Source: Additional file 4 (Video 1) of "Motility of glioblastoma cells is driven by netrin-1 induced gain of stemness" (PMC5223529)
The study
The authors test what the secreted guidance protein netrin-1 does in glioblastoma, using patient tumour samples, mouse xenografts and cell cultures. Here, cells of the human glioblastoma line U251MG were grown in serum-free medium with growth factors, where stem-like cells form floating balls called neurospheres. The neurospheres were embedded in Matrigel, a gel of extracellular matrix, and filmed.

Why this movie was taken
It is the control of a pair; the other movie has recombinant netrin-1 (50 ng/ml) added to the medium. Here the medium is plain DMEM/F12. The frames carry no treatment label, so the control identity rests on the caption. Single panel, transmitted light, no fluorescent marker, Cell-IQ system, 10x objective. One frame about every 30 min; the printed clock runs from 0 h to 24 h 24 min. Scale bar 200 µm.

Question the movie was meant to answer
What happens to the area and outline of a neurosphere in Matrigel over about 24 h without added netrin-1?

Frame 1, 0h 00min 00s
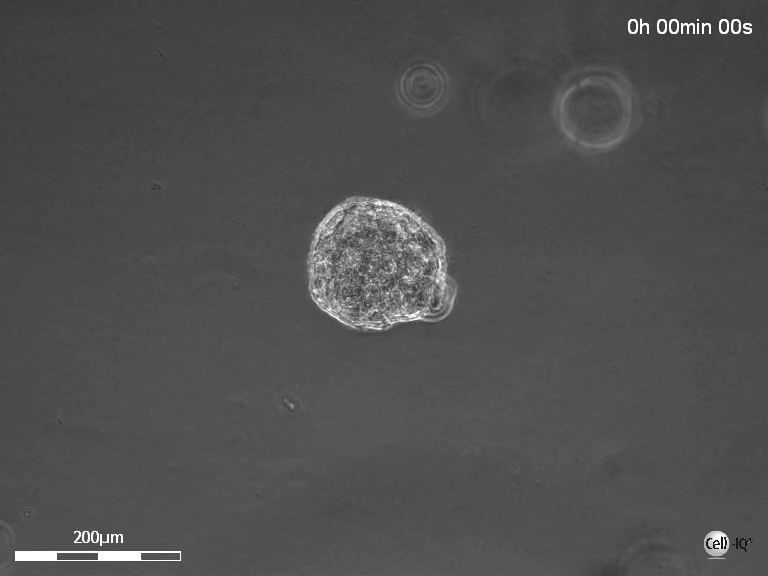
The glioblastoma cells sit here as a compact neurosphere, a ball of U251MG cells held together by cell-cell adhesion, typically cadherin-based, after growth in serum-free medium that favours stem-like cells. Around it lies Matrigel, rich in laminin and collagen IV, which the outer cells can grip through integrins. In other glioma work, such cells extend actin-driven protrusions, pull on and degrade the matrix, and invade singly or in strands (PMC5602046); cohesion and cortical tension oppose this by keeping the surface smooth. Netrin-1 signals through receptors such as DCC and UNC5 and could shift that balance. This control, identified by its caption, shows what the cells do without added netrin-1, although they may secrete some of their own, as other glioblastoma lines do (PMC3182204).

At time zero, cohesion dominates. The sphere is about 160 µm across, with a nearly continuous, rounded margin and no cells or long processes in focus around it; the blurred rings farther off are probably other spheres in other planes. Refractile, tightly packed cells give its interior a granular texture, but the transmitted light cannot tell us which are stem-like, dividing or dying. One rounded bulge on its flank is probably a loosely attached cell or small cluster, slightly out of focus; a single frame cannot show whether it is budding out or was simply embedded that way.

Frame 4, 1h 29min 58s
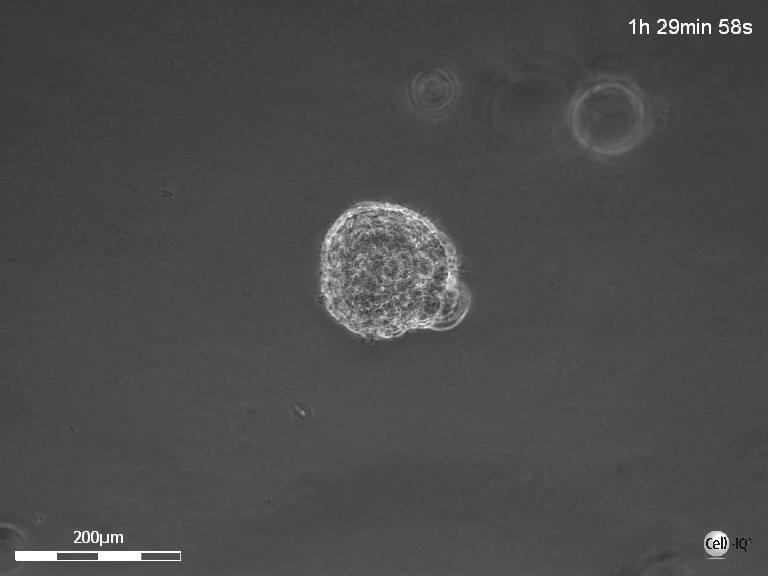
The outer glioblastoma cells are beginning to engage the Matrigel while the ball stays cohesive. The margin was smooth at the start, but a few fine, dark bristles already show at one stretch of it by 30 min; by 1 h 30 min they stand at several places around the circumference, reaching roughly 10–15 µm at most. They are probably thin actin-based protrusions, filopodia or small spikes, with which surface cells probe the gel and form integrin adhesions. Some could instead be matrix fibres bunched by cell traction, which unlabelled light cannot separate from protrusions.

Cell-cell cohesion still holds: the body remains about 160 µm across and no cell has left it, so probing has started without measurable spreading. The flank bulge stays attached and barely extends further, which gives no support to active budding. The sphere's displacement is shared by other objects in the gel, so it is not migration. The contacts appear without added netrin-1.

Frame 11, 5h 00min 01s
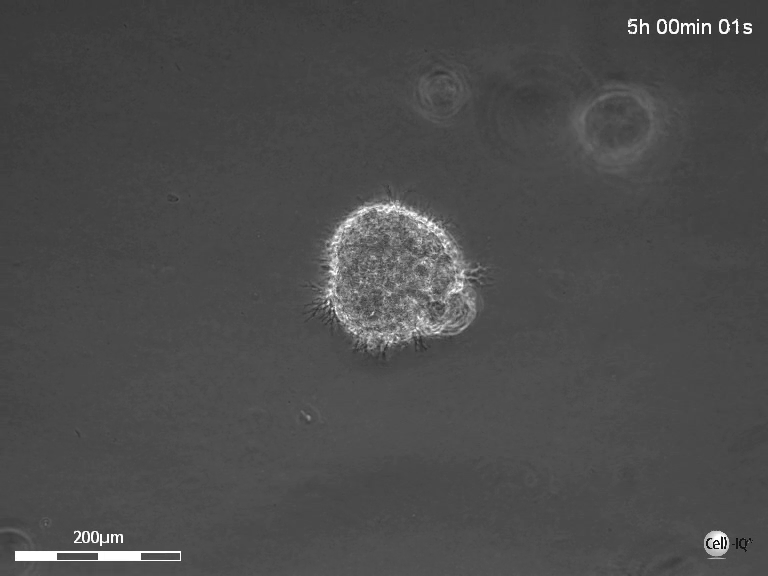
The surface glioblastoma cells have moved from probing the Matrigel to building longer, lasting processes in it. The short bristles become clear tufts by about 3 h, and by 5 h the longest reach roughly 30–35 µm, several of them forked. They persist at the same sites between half-hourly frames with a net gain of only some 5–6 µm per hour. Single filopodia typically extend and retract within minutes, so adhesion to the gel is probably stabilising these processes. Their branching and tapering favour cell processes over bunched matrix fibres, without excluding some of the latter.

Protrusion is uneven: tufts are densest at a few places on the rim, while the flank bulge stays smooth, perhaps because its cells are less adhesive or less healthy. The rim is rougher, possibly from traction at the tufts, but the body remains near 160 µm and no cell body has left. Without added netrin-1, the outline is changing well before the body area.

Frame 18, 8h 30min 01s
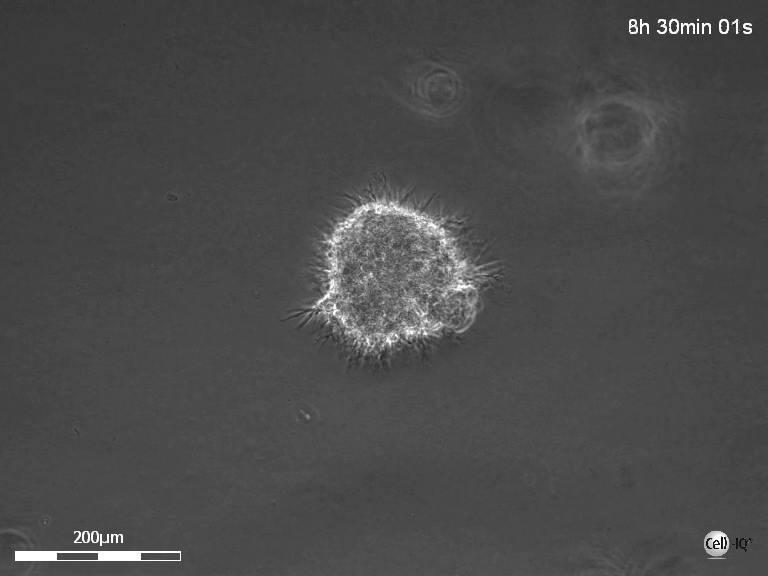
The glioblastoma surface cells now protrude into the Matrigel around almost the whole ball, and at one site the cell layer itself is being drawn outward. Processes lengthen steadily between the earlier tufts, reaching roughly 30–35 µm over much of the rim and about 45 µm beside the flank bulge. On the opposite side, one tuft changes character between about 6 and 7 h: the margin behind it becomes a refractile cone, and by 8 h 30 min its splayed tips lie some 55 µm from the original rim.

The cone is probably a surface cell, or a few, moving into the base of its processes as integrin adhesions and actomyosin pull against the gel. This resembles the leader cells of other invasive spheroids, but no nucleus or cell boundary is resolved. Cohesion still holds it to the ball, and no cell has detached. The dense core keeps its size, but the refractile margin, averaged around the ball, now lies some 8–10 µm farther out than at the start; surface cells are probably beginning to spread, though crowded process bases may contribute. The bulge stays smooth, which further weakens the budding idea. Extensive protrusion therefore occurs without added netrin-1.

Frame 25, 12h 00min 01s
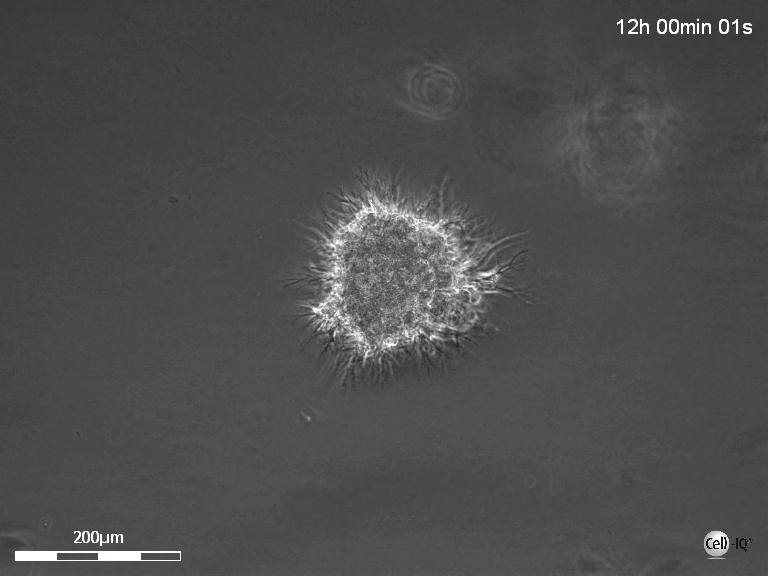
The glioblastoma cells are pushing their processes deeper into the Matrigel, and a second invasive point has formed beside the flank bulge. From about 10 h, long, curved processes fan out there. A refractile cone then lengthens behind them, and by 12 h the tips lie roughly 75–80 µm from the rim. Surface cells are probably advancing along adhesions built earlier, as suggested for the first cone. That first cone has not kept going: its foremost tips have drawn back by 10–15 µm while its base has broadened, so leading points can stall, perhaps when adhesions slip or traction shifts to neighbouring cells.

Below that cone, a faint, slightly defocused bundle grows straight out from the sphere, from about 60 µm at 11 h 30 min to about 75 µm at 12 h, so a third front is opening in another plane. Elsewhere most processes reach about 40–50 µm. The bulge's smooth outline breaks up after about 10 h and fine processes appear along it, so its cells now seem to engage the gel, weakening the earlier suggestion of poor health. The refractile rim broadens, consistent with outer cells loosening, while the core is unchanged and no detached cell is visible. A blurred neighbouring body's ring has turned ragged since about 5 h, so another sphere is probably invading too, also without added netrin-1.

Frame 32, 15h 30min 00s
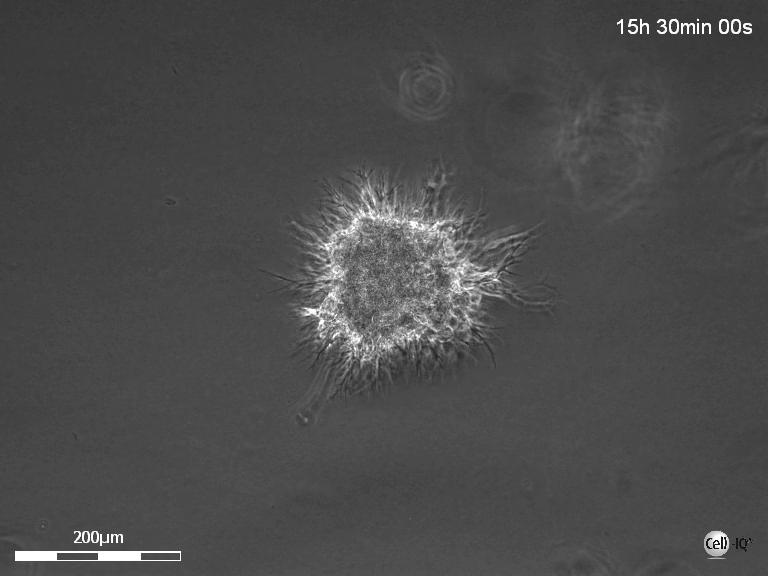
The glioblastoma cells are extending their longest processes yet, and several surface cells are probably following them into the Matrigel. Beside the flank bulge, tips move from about 75–80 to 105 µm from the rim, some 8 µm per hour. A thin process on the opposite side reaches about 80 µm, while the first cone hardly advances.

The faint bundle that was about 75 µm long at 12 h is the fastest front. It advances from the sphere outward by roughly 20 µm per hour until 13 h 30 min, and by about 14 h it reaches a small object already in the gel, nearly 120 µm from the rim. The object, only about 10 µm long, keeps its rod-and-dot form and shows no growth of its own, so it is probably debris, and contact by chance is the simplest reading. Elsewhere, a cell-like outline protrudes from the rim from about 13 h and then elongates, and a refractile thickening appears far along another process by 15 h, perhaps a cell body moving outward.

The bulge's rounded outlines merge into the ragged margin as its processes lengthen, supporting active engagement. The outer layer is loosening, but the dense core barely changes and no detachment is visible.

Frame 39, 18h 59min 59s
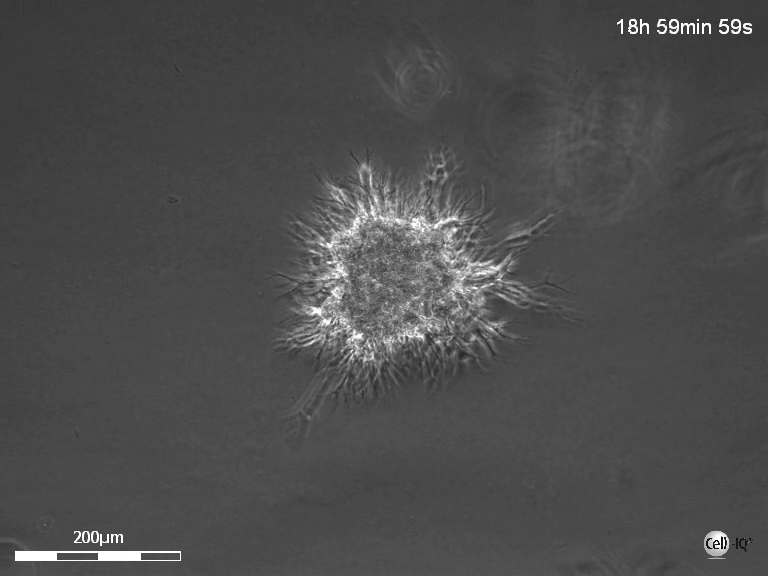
The glioblastoma cells are still lengthening their processes, and more of the outer layer appears to be moving into the Matrigel. Beside the former bulge, the leading tips go from about 105 to 130–135 µm from the rim, still roughly 8 µm per hour. In the same fan, a refractile swelling lies farther out along the other main branch by 19 h, supporting the idea of a cell body travelling along its process, though no nucleus is resolved.

The cell-like outline that rose from the rim at 13 h has stretched into a thick, refractile spike with splayed tips by 16 h 30 min to 17 h 30 min, so a surface cell is probably elongating into the gel; a second, shorter spike thickens beside it from about 17 h 30 min. Elsewhere the thin 80 µm process shortens by 15–20 µm and the first cone does not advance, so protrusion remains locally reversible. The long strand grows on past the small object, which stays in place and does not spread, and its forked end lies about 150 µm from the rim by 19 h, the farthest reach so far. That makes attraction to the object unlikely.

The dense core barely changes and no detachment is clear. Without added netrin-1, invasion remains attached to the sphere.

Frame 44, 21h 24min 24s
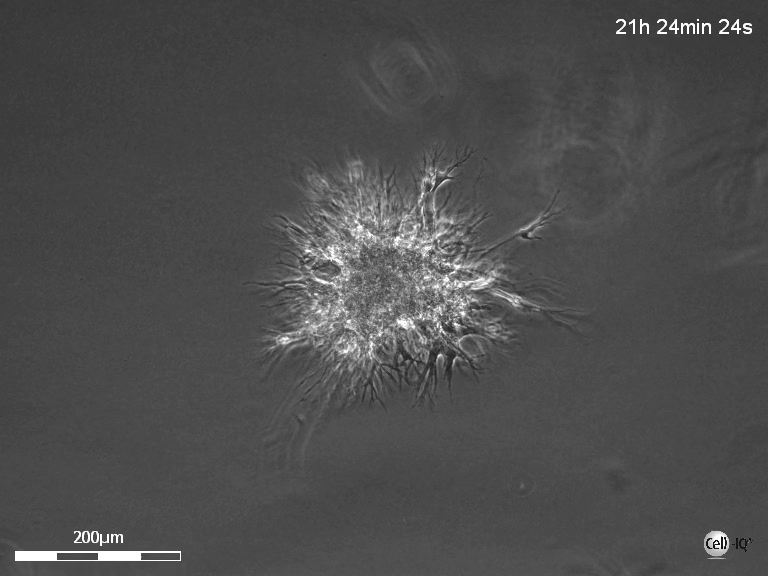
The glioblastoma cells keep extending into the Matrigel, but their fronts now differ in pace. By 21 h the fan's foremost tips have gained only some 5–10 µm in two hours, less than their earlier 8 µm per hour; maturing adhesions or denser gel may be holding them back. The fan's other branch goes from about 120 to 140 µm, and the long strand's forked end from about 150 to 170–175 µm, so any such brake is local.

On that other branch, the swelling becomes a spindle between 19 h 30 min and 21 h, with a forked leading process ahead and a thin trailing link to the sphere behind. It moves outward by several micrometres, which strengthens the case for a migrating cell body, though no nucleus is visible.

The sharp change between 21 h and 21 h 24 min is mostly a focus shift, because distant blurred objects change too. The apparently smaller core and sudden dark processes therefore do not show shrinkage or a burst of invasion. The new plane sharpens the spindle and shows that processes occupy several depths, so the flat outline undercounts them. Rounded outlines in the rim could be cells or gaps. No detachment is clear without added netrin-1.

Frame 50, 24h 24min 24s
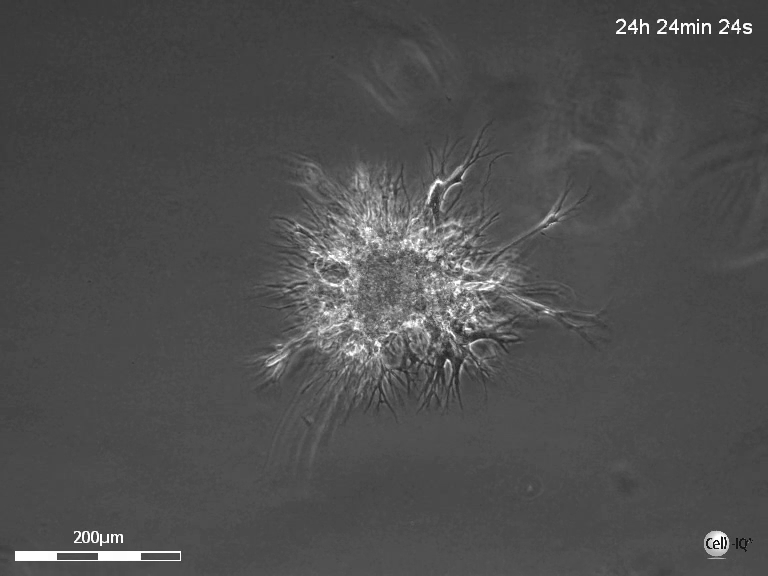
The glioblastoma cells are still invading at 24 h, and cell bodies probably follow their leading processes outward. The focal plane is now nearly steady, so the growth is easier to trust. On the fan, the spindle-shaped swelling moves about 15–20 µm from the core while its forked tips gain about 25 µm and its trailing link persists. That suggests elongated migration, with adhesion in front and contraction behind. The fan's neighbouring branch, which had already slowed, gains only about 10 µm in the same three hours, so pace still differs between adjacent processes in the same gel.

The process that has carried a refractile thickening since about 15 h now shows a thick stalk, and its tips gain more than 30 µm as a clear loop opens between its arms, so some rounded outlines may be gaps. Another refractile body elongates outward on the opposite flank, but the long strand, now blurred, advances little.

The core stays compact and no detachment is clear. In this one control sphere, area depends on definition: the envelope of processes roughly doubled in width to about 300 µm, while the dense core changed little. Any netrin-1 effect must be judged against this baseline.

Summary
A neurosphere stays whole while cell-cell adhesion outweighs the pull of its surface cells on the matrix. The gel probably gives those cells integrin footholds, letting actin-driven processes lengthen and cell bodies follow. This U251MG sphere began smooth and about 160 µm across. The first fine bristles showed by 30 min, stood at several sites by 1 h 30 min and became lasting, forked tufts of 30–35 µm by 5 h. By 8 h 30 min processes ringed almost the whole ball, and the cell layer was being drawn out at one site. A fan beside the flank bulge advanced from about 10 h, its tips reaching 75–80 µm from the rim at 12 h and 130–135 µm at 19 h. A separate strand, faint at 11 h 30 min, overtook it, reaching about 150 µm at 19 h and 170–175 µm at 21 h. From 13–15 h, outlines and refractile swellings, probably cell bodies, moved out along processes; one was spindle-shaped by 20–21 h and farther out at 24 h 24 min. Some points stalled or shortened. No cell clearly detached, and no nuclei or molecules were visible.

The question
Without added netrin-1, the outline changed from smooth and rounded to a ragged, spiky margin with a few long invasive strands. The envelope of processes widened from about 160 to about 300 µm, with the longest tips beyond that, so its area grew roughly threefold. The compact core did not clearly enlarge, but a loosened, refractile rim formed around it, its margin moving out some 20–25 µm by 19 h. The frames at 0, 5, 12 and 19 h show this best. The answer is clear for outline but partial for area: it depends on where the edge is drawn, and focus shifts after 21 h. A blurred neighbouring body also became ragged, so this behaviour is probably not unique, but one measurable control sphere cannot show netrin-1's effect, and the cells may make their own netrin-1.

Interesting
First, leadership is uneven and changes. The earliest cone stalled by 12 h while the fan advanced, and two branches of that fan later moved at different speeds, suggesting competition or local differences in adhesion. The differences are clear; their cause is not. Labelled nuclei, F-actin and matrix beads could test whether leaders are fixed cells and whether traction shifts between them.

Second, the flank bulge stayed smooth until about 10 h, then grew processes. Its cells may need time to build adhesions, or may have been shielded from the gel. The delay is fairly certain, within focus limits. Imaging active integrin and laminin around similar bulges, with a viability dye, could separate these.

Third, the long strand grew out at roughly 20 µm per hour between 11 h 30 min and 13 h 30 min, more than twice the fan's pace, reached a small object by about 14 h and passed it. The object never spread, so it is probably debris met by chance. Why this front was fastest is unknown: several cells may share one track, or the gel may be softer there. Confidence in the growth is good, in its speed moderate because it lies out of focus. Three-dimensional imaging with labelled nuclei and beads would test it.

